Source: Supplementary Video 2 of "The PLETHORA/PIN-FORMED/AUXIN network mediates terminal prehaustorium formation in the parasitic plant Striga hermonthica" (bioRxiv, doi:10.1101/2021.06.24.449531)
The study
The authors follow the young root of Striga after germination is induced with the strigolactone analogue GR24, and examine its anatomy, cell division and auxin. They also place germinated Striga beside roots of Arabidopsis thaliana that carry auxin-response reporters.

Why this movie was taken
It is one of three time-lapse videos of Arabidopsis seedlings with germinated Striga. Only Arabidopsis carries the reporter DR5::vYFP (yellow; brighter where auxin response is high); Striga is not labelled. Left panel: grey transmitted-light image with YFP overlaid. Right panel: 3D view of the YFP channel alone, from confocal Z-stacks (10x objective, 104 slices according to the methods). The printed clock runs from 0 to 23 h; scale bar 50 µm. The caption gives only the video number, and the text does not say exactly which pairing of the two plants this file shows.

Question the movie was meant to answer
Does the auxin-response signal in the Arabidopsis root change over time in the presence of a Striga seedling, and if so, when and in which part of the root?

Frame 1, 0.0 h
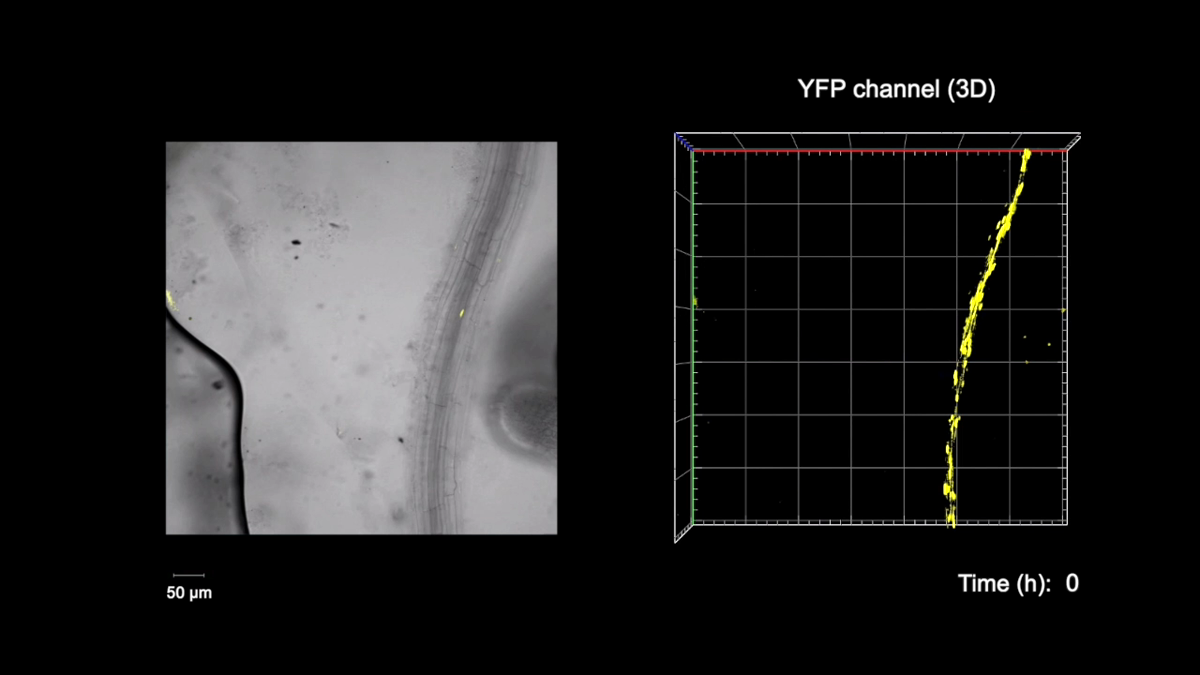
The host here is an Arabidopsis root, seen along a mature stretch with no tip in view: long, elongated cell files flank a darker central cylinder, the stele, which holds xylem and phloem. In roots generally, auxin made largely in the shoot travels through the stele toward the tip. Cells that perceive it degrade Aux/IAA repressors, freeing ARF transcription factors to activate promoters such as DR5. DR5::vYFP therefore reports transcriptional response to auxin, not the hormone itself, and lags behind it by the time needed to make and mature YFP.

Striga invades host roots through a haustorium formed at its root tip, aiming for the host xylem. The experiment asks whether its presence changes the host's auxin response, and where. The out-of-focus rounded body beside the root is probably the Striga seedling or its seed, but with no label I cannot confirm this, nor any contact.

At the start, the auxin response is confined to a narrow, patchy strand following the stele, with no obvious focus beside the neighbouring body and little signal in the outer tissues. The discrete elongated patches probably mark individual vascular cells or their nuclei. This looks like ordinary vascular auxin response, the baseline for judging later change. The overlay shows only one bright spot, probably because it samples less depth than the 3D view.

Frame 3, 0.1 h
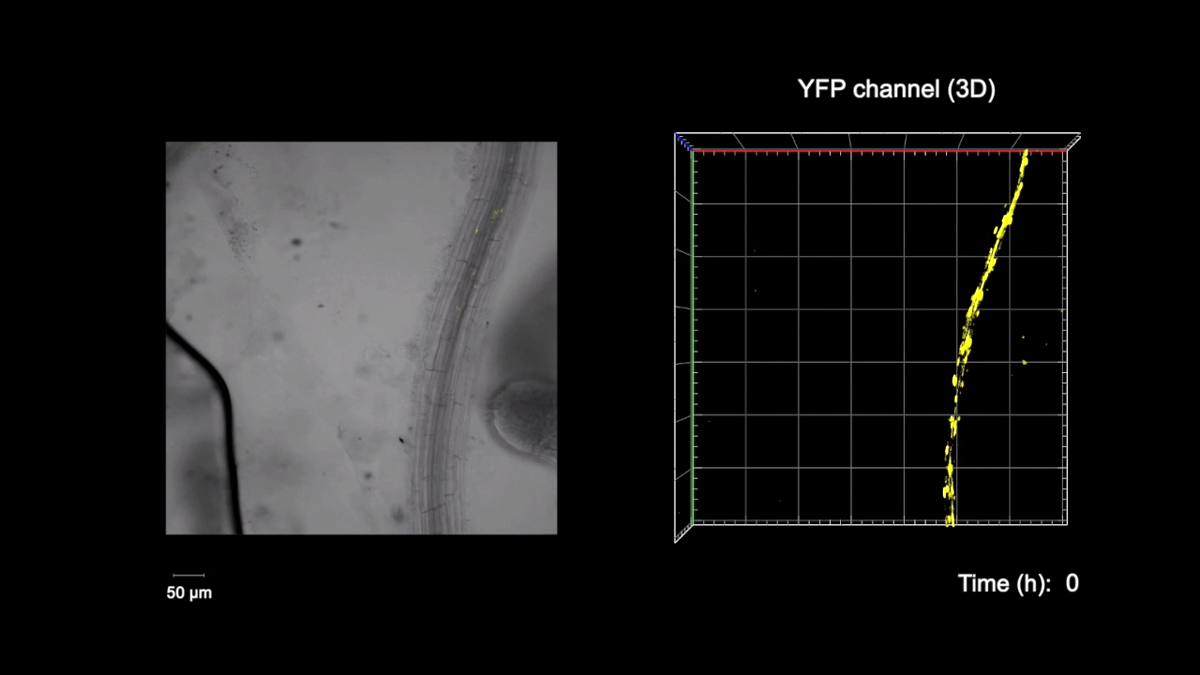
The host's auxin response has not meaningfully changed: DR5::vYFP still follows the stele as a patchy strand, with no new focus beside the neighbouring body and no spread into the outer cell layers. The printed clock still reads 0 h. A new response would need transcription, translation and YFP maturation, so the slightly thinner strand and the different faint specks in the overlay are better explained by a shift in focal plane than by cells switching the reporter on or off.

The sharper focus does help with the neighbour. It has a rounded end with a cellular texture and a fringed edge, roughly 130 µm across where it leaves the view, which would fit a Striga radicle tip, perhaps with its darker seed behind it. That remains a guess. In this plane a gap of roughly 30 µm separates it from the host epidermis, so I see no attachment. Any early influence would therefore probably have to be by diffusible signals, but none is evident yet.

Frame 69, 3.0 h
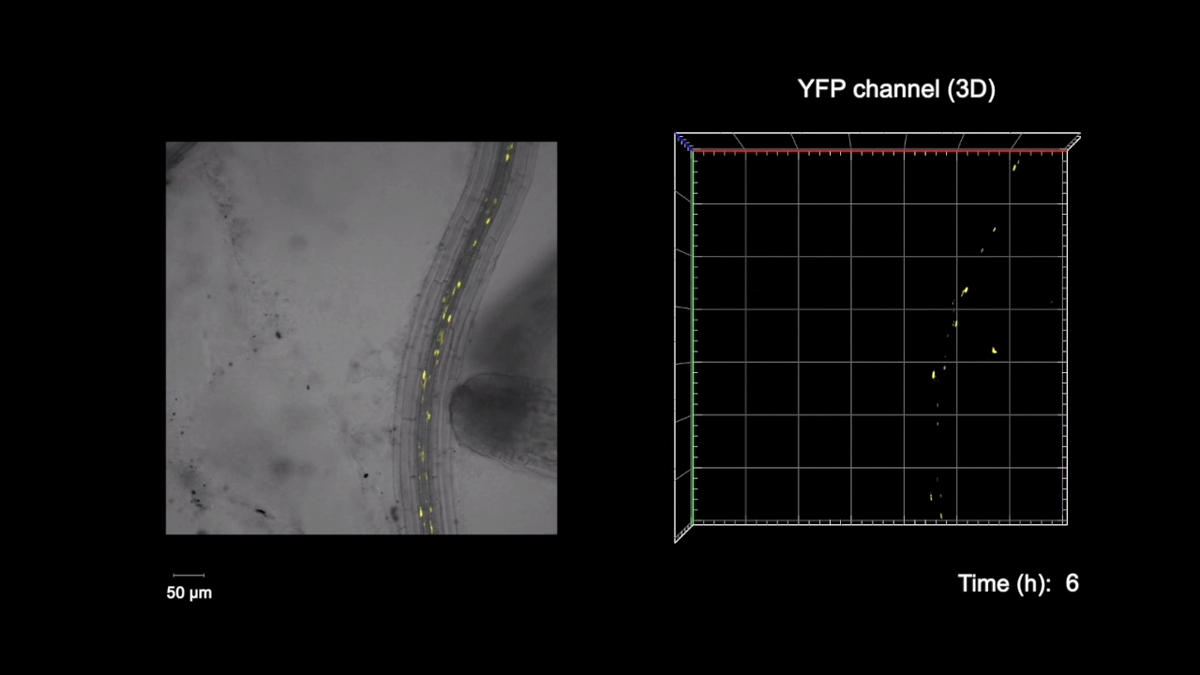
By the printed clock (6 h), the host's reporter signal has declined throughout the visible stele. DR5::vYFP goes from a nearly continuous strand to scattered spots; the 3D view has lost over three quarters of its signal by 3 h and about 97% by 6 h. No new focus forms opposite the neighbour, so induction by Striga is not supported. The decline is uneven, though: the stretch just above the neighbour's tip still holds about a third of its starting signal at 4 h, against a sixth or less elsewhere. That stretch began as one of the weakest, so this is slower fading at most. Vascular cells may be responding less to auxin. But fluorescent proteins often persist for hours, so bleaching or a depth shift may contribute. The overlay briefly brightened as the stele came into focus, and at 6 h it still shows more positive cells than the 3D view, many of them compact, elongated spots that are probably nuclei.

The neighbour now looks like a blunt, cylindrical root tip, strengthening the Striga reading. Its gap to the host epidermis closes in this plane by about 3–4 h. From then to 6 h the host is displaced by roughly 20 µm while background debris stays put, so the tip has probably begun to push. Penetration is not visible.

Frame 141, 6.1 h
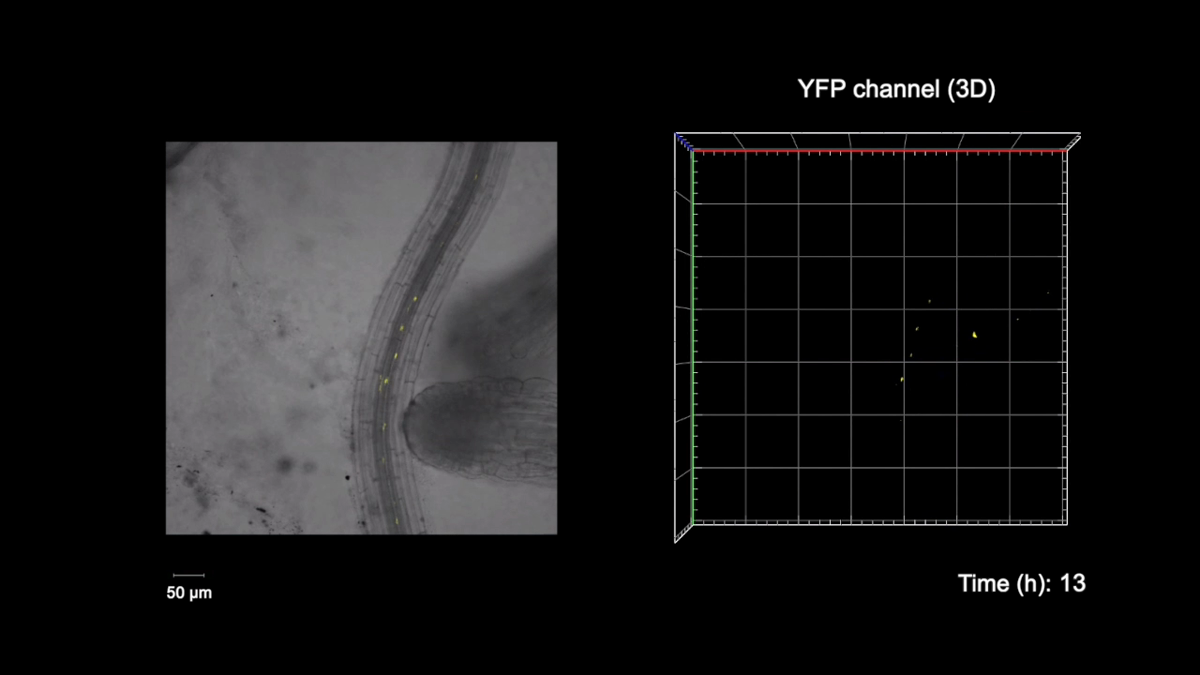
The host's vascular auxin response keeps running down. Between 6 and 13 h on the printed clock, stelar cells dim one by one until only a few weak DR5::vYFP spots remain, about a tenth of the 6 h signal. The stele stays in reasonable focus, so a depth shift explains this less well. A spot off the host, at the blurred body, loses only about a tenth of its signal over the same hours. It is probably autofluorescence, and its steadiness argues against a general failure of detection. Falling DR5 transcription with reporter turnover is plausible, but bleaching of YFP still competes, and without a Striga-free root the loss cannot be pinned on the neighbour.

The last cells visible in 3D lie within about 200 µm of the neighbour's tip, all on one side of it. This continues the slower fading there, but these cells were already positive and also dim, so it is not induction.

The neighbour, with cell files now visible behind its dense tip, stays against the epidermis while the host bows away by roughly 60 µm, or about 8 µm per hour. Background debris moves only a few micrometres, so Striga elongation most likely pushes it. No penetration is visible.

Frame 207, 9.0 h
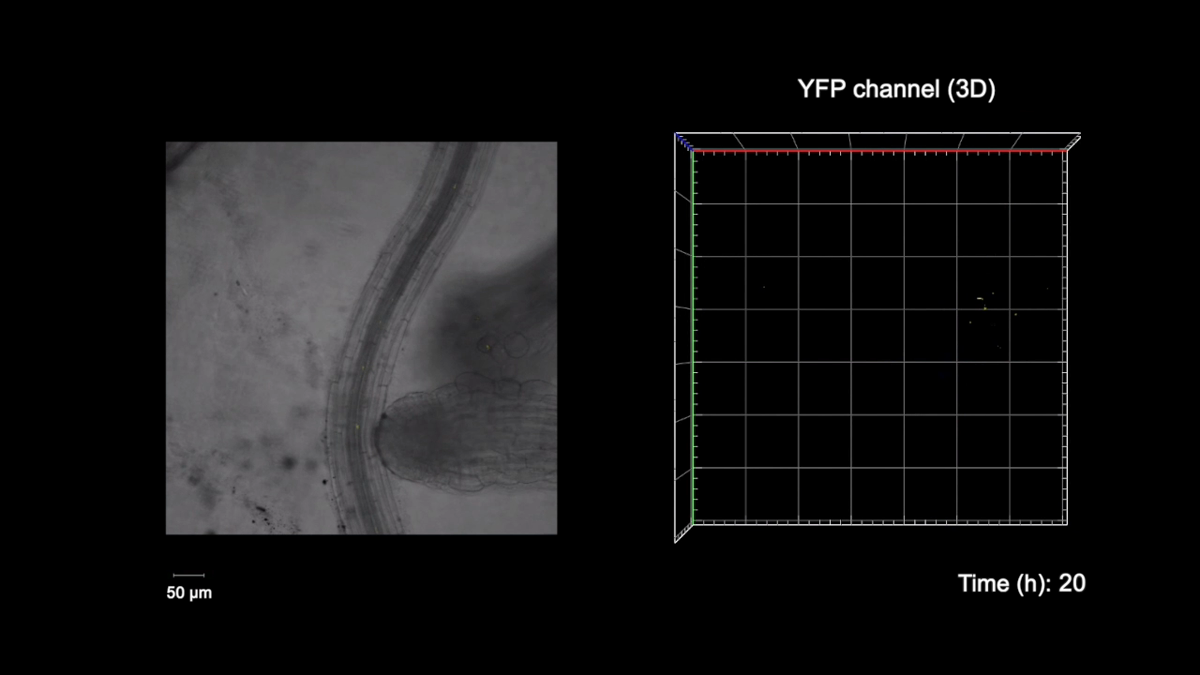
The host's stelar auxin response has fallen almost to the detection limit. Between 13 and 17 h on the printed clock, the last DR5::vYFP-positive cells thin out to a few in the stele just above the neighbour's tip. By 20 h the 3D view shows none in the host, and the overlay keeps only faint spots, one beside the tip. These look like remnants rather than induction, since no brighter focus has built up at the contact. The stele stays in focus, so falling DR5 output is plausible, but bleaching remains unresolved.

The off-host spot now fades too, and is gone by about 17 h; small specks then appear in the blurred body. Unlabelled Striga tissue there would make autofluorescence likely.

The neighbour's tip and the host shift together by roughly 45 µm while background debris stays put, which again points to pushing by Striga elongation rather than drift. Surface cells behind its tip bulge outward, perhaps through radial expansion. Penetration is still not visible.

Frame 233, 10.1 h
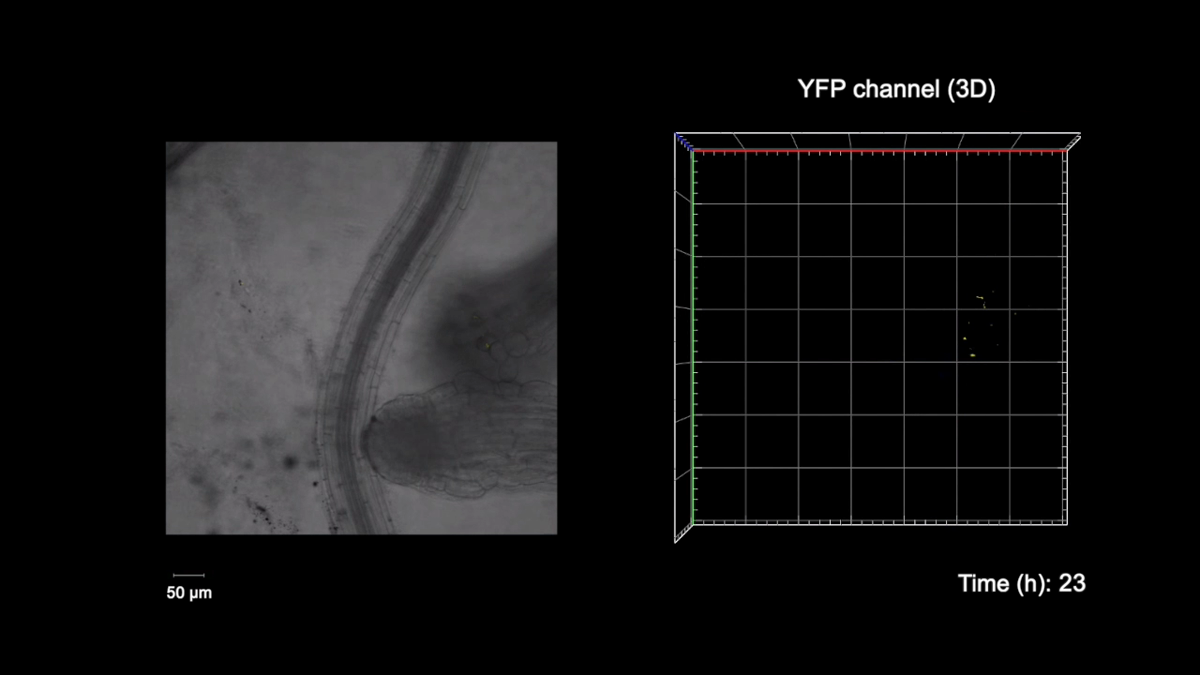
The host's stele now shows no detectable DR5::vYFP. The last faint spots, including the one beside the neighbour's tip, vanish early in this interval and do not return by 23 h, which supports remnants rather than a late response. Over the recording so far, the stelar auxin response is lost without a new focus forming at the contact. Reduced auxin signalling is plausible, but bleaching and the missing Striga-free control leave the cause open.

A few specks do appear between 21 and 22 h, but they map to the blurred body off the host. They are probably autofluorescence of unlabelled Striga tissue and should not be counted as host response.

The presumed Striga root keeps advancing, by roughly 15–20 µm in 3 h, and the host bows away by nearly as much while background debris stays put. Cell elongation behind the tip probably drives this push. The tip itself stays blunt, but the root has thickened just behind it: surface cells on both flanks now bulge, and the bulged zone, roughly 100–170 µm behind the apex, is close to 200 µm wide where the root was about 160 µm at mid-recording. Radial cell expansion is an early sign of haustorium formation in Striga's family (PMC6726735), so this could be a first step, though I see no haustorial hairs and no penetration.

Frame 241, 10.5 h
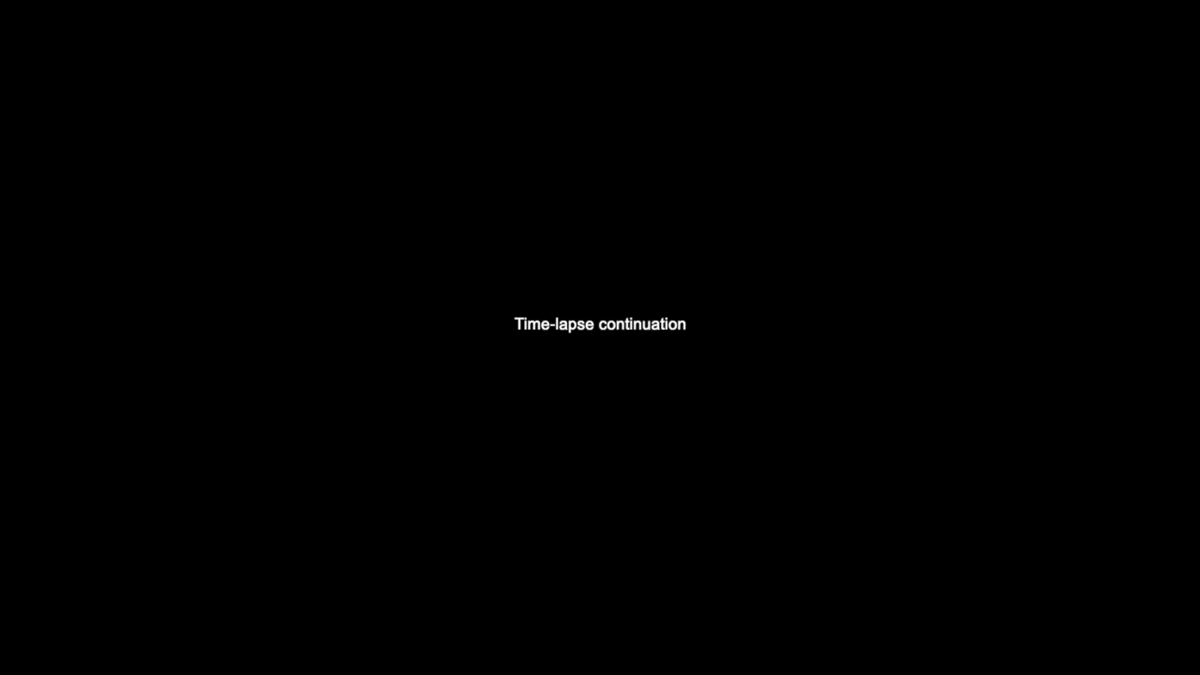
The host's stele is still without detectable DR5::vYFP when this first stretch of recording ends, with the printed clock at 23 h. The specks that remain lie at the blurred body off the host, as before. The presumed Striga tip and the adjoining host tissue shift together by only a few micrometres while background debris stays put. This fits continued slow pushing by root elongation. The thickened zone with bulging surface cells persists behind the tip, and no penetration is visible.

The recording then breaks for a continuation, so the tissue cannot be followed here. The absence of a response at the contact therefore holds only up to 23 h, and a later one remains possible. If stelar signal returns after the break, host cells may have made new YFP, but only if the same root and imaging settings carry over. A restart alone could change detected brightness.

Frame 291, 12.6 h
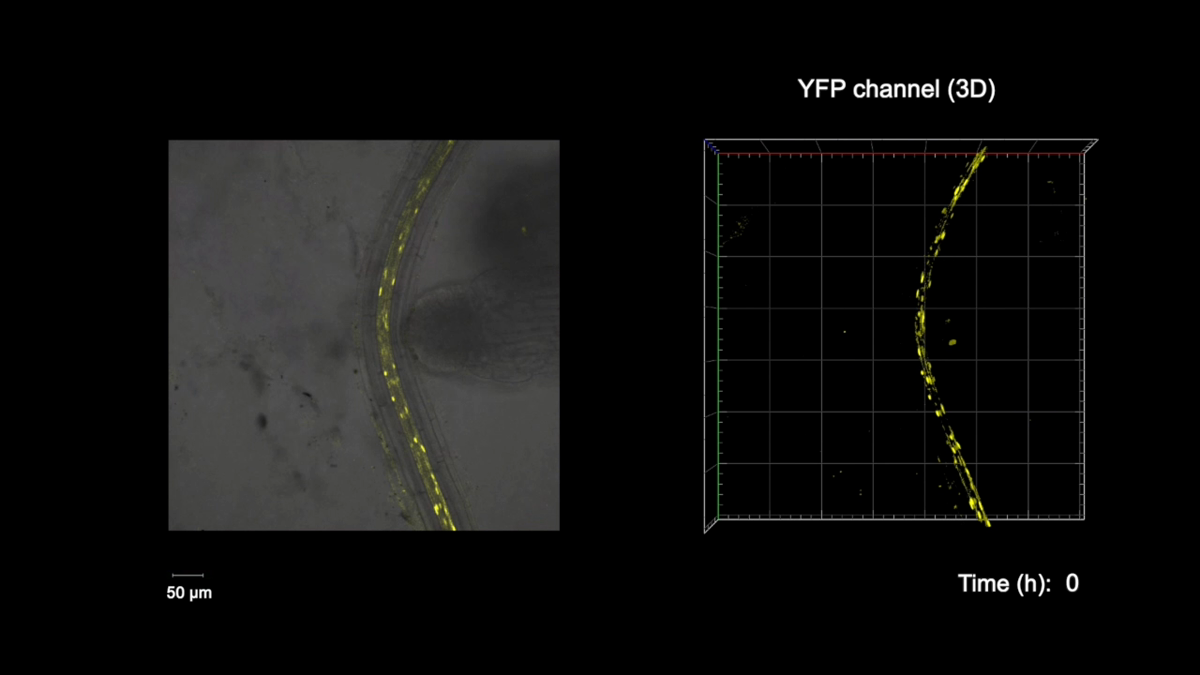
The host's stele shows a strong DR5::vYFP signal again. It runs along the whole visible stretch as a diffuse strand with compact bright spots, probably nuclei, and is no stronger beside the neighbour than near either end. The printed clock restarts at 0 h and the length of the pause is unknown, so no rise was watched. The sequel is labelled a continuation, and the same bulging flank, blurred body and sharper bow make the same root, pushed further, the likely reading; a different plant is not excluded.

If it is the same root, its vascular cells are alive and the earlier loss was not permanent. They may have renewed YFP that had been bleached, or their auxin response may have fallen and recovered; the movie does not separate these. Higher detection settings could also contribute, since faint signal appears along the host's outer edge.

The presumed Striga tip lies against the bend without visible penetration. A new spot in the 3D view maps near its apex, outside the stele, and could be autofluorescence.

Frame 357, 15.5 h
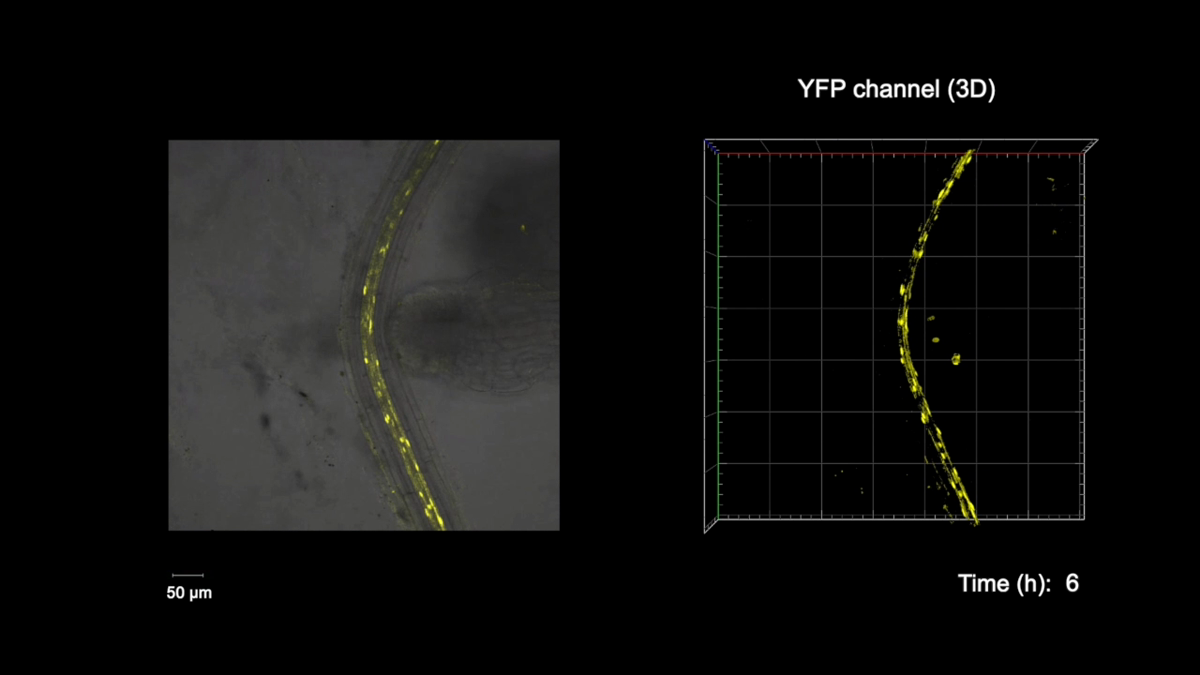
The host's stelar auxin response not only holds up but probably climbs. Over 6 h on the restarted clock, the DR5::vYFP signal in the 3D view grows steadily to nearly one and a half times its starting level, whereas in the first recording most of it was lost by 6 h. The gain is uneven. The stele at and around the bend, where the presumed Striga tip presses, gains most, nearly doubling in places, while the outermost stretches at either end of the view gain about a tenth. This is a hint of a regional rise rather than a sharp focus, since gaps well above and below the bend also fill. Bending, obstructed auxin flow or a signal from Striga could each cause it, but so could the pushed stele moving to a depth where it is detected better. If scanning dose is unchanged, bleaching alone becomes a weaker explanation of the earlier fade; changed settings remain possible.

The tip and the host's bend advance together steadily, by about 25–30 µm while debris barely moves, consistent with continued pushing by Striga elongation. The flank behind the tip also bulges slightly further. No penetration is visible.

A ring-like spot appears abruptly at about 3 h and travels with the tip, as do the two smaller spots near its apex. They probably lie on or in unlabelled Striga tissue as autofluorescent cells or attached particles, so they do not report auxin.

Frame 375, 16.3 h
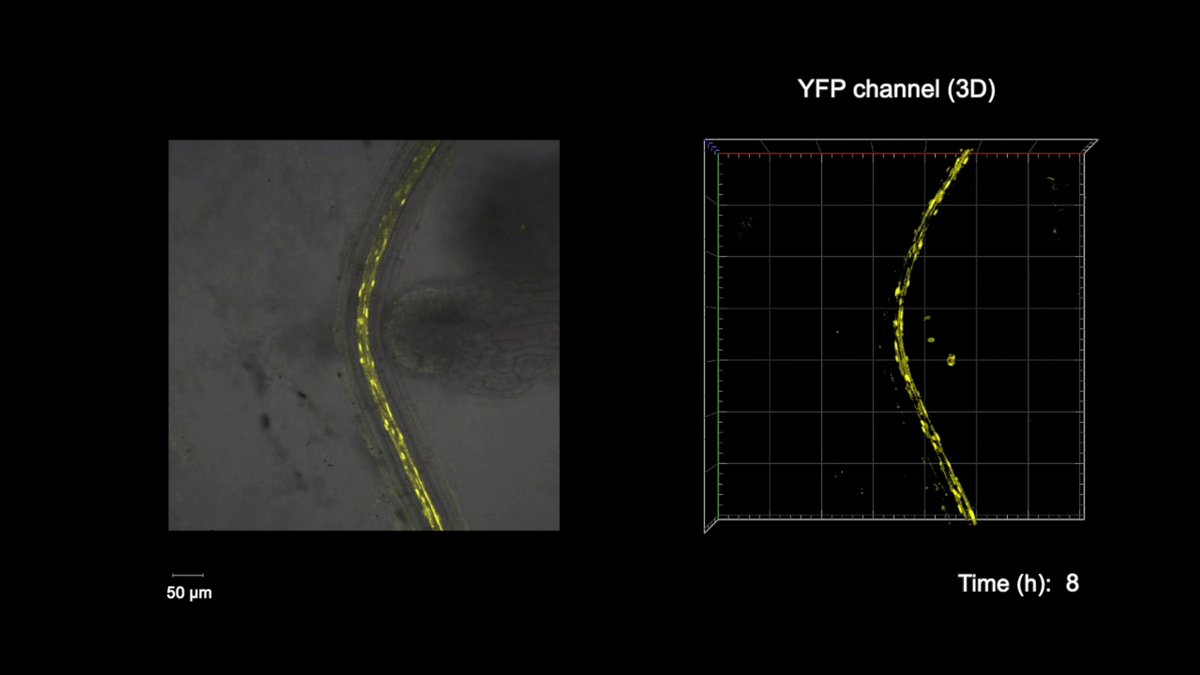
The host's vascular auxin response persists rather than running down. Between 6 and 8 h on the restarted clock, DR5::vYFP stays strong throughout the visible stele, and its thin files become slightly more continuous, both beside the presumed Striga tip and farther toward the top of the field. Because the gain is shared along the root, it does not strengthen the earlier hint of a local rise. The overlay brightens more than the 3D view, so a focus shift probably accounts for much of its change.

From 7 h, faint specks extend along the host's outer, convex flank toward the bend. Stretched outer cells could be starting a weak auxin response, but faint specks also appear in the empty medium by 8 h, so background or autofluorescence is just as plausible.

The tip, its off-stele spots and the host's bend move together by roughly 8 µm, consistent with continued pushing by Striga elongation at a similar or slightly slower pace. No penetration is visible.

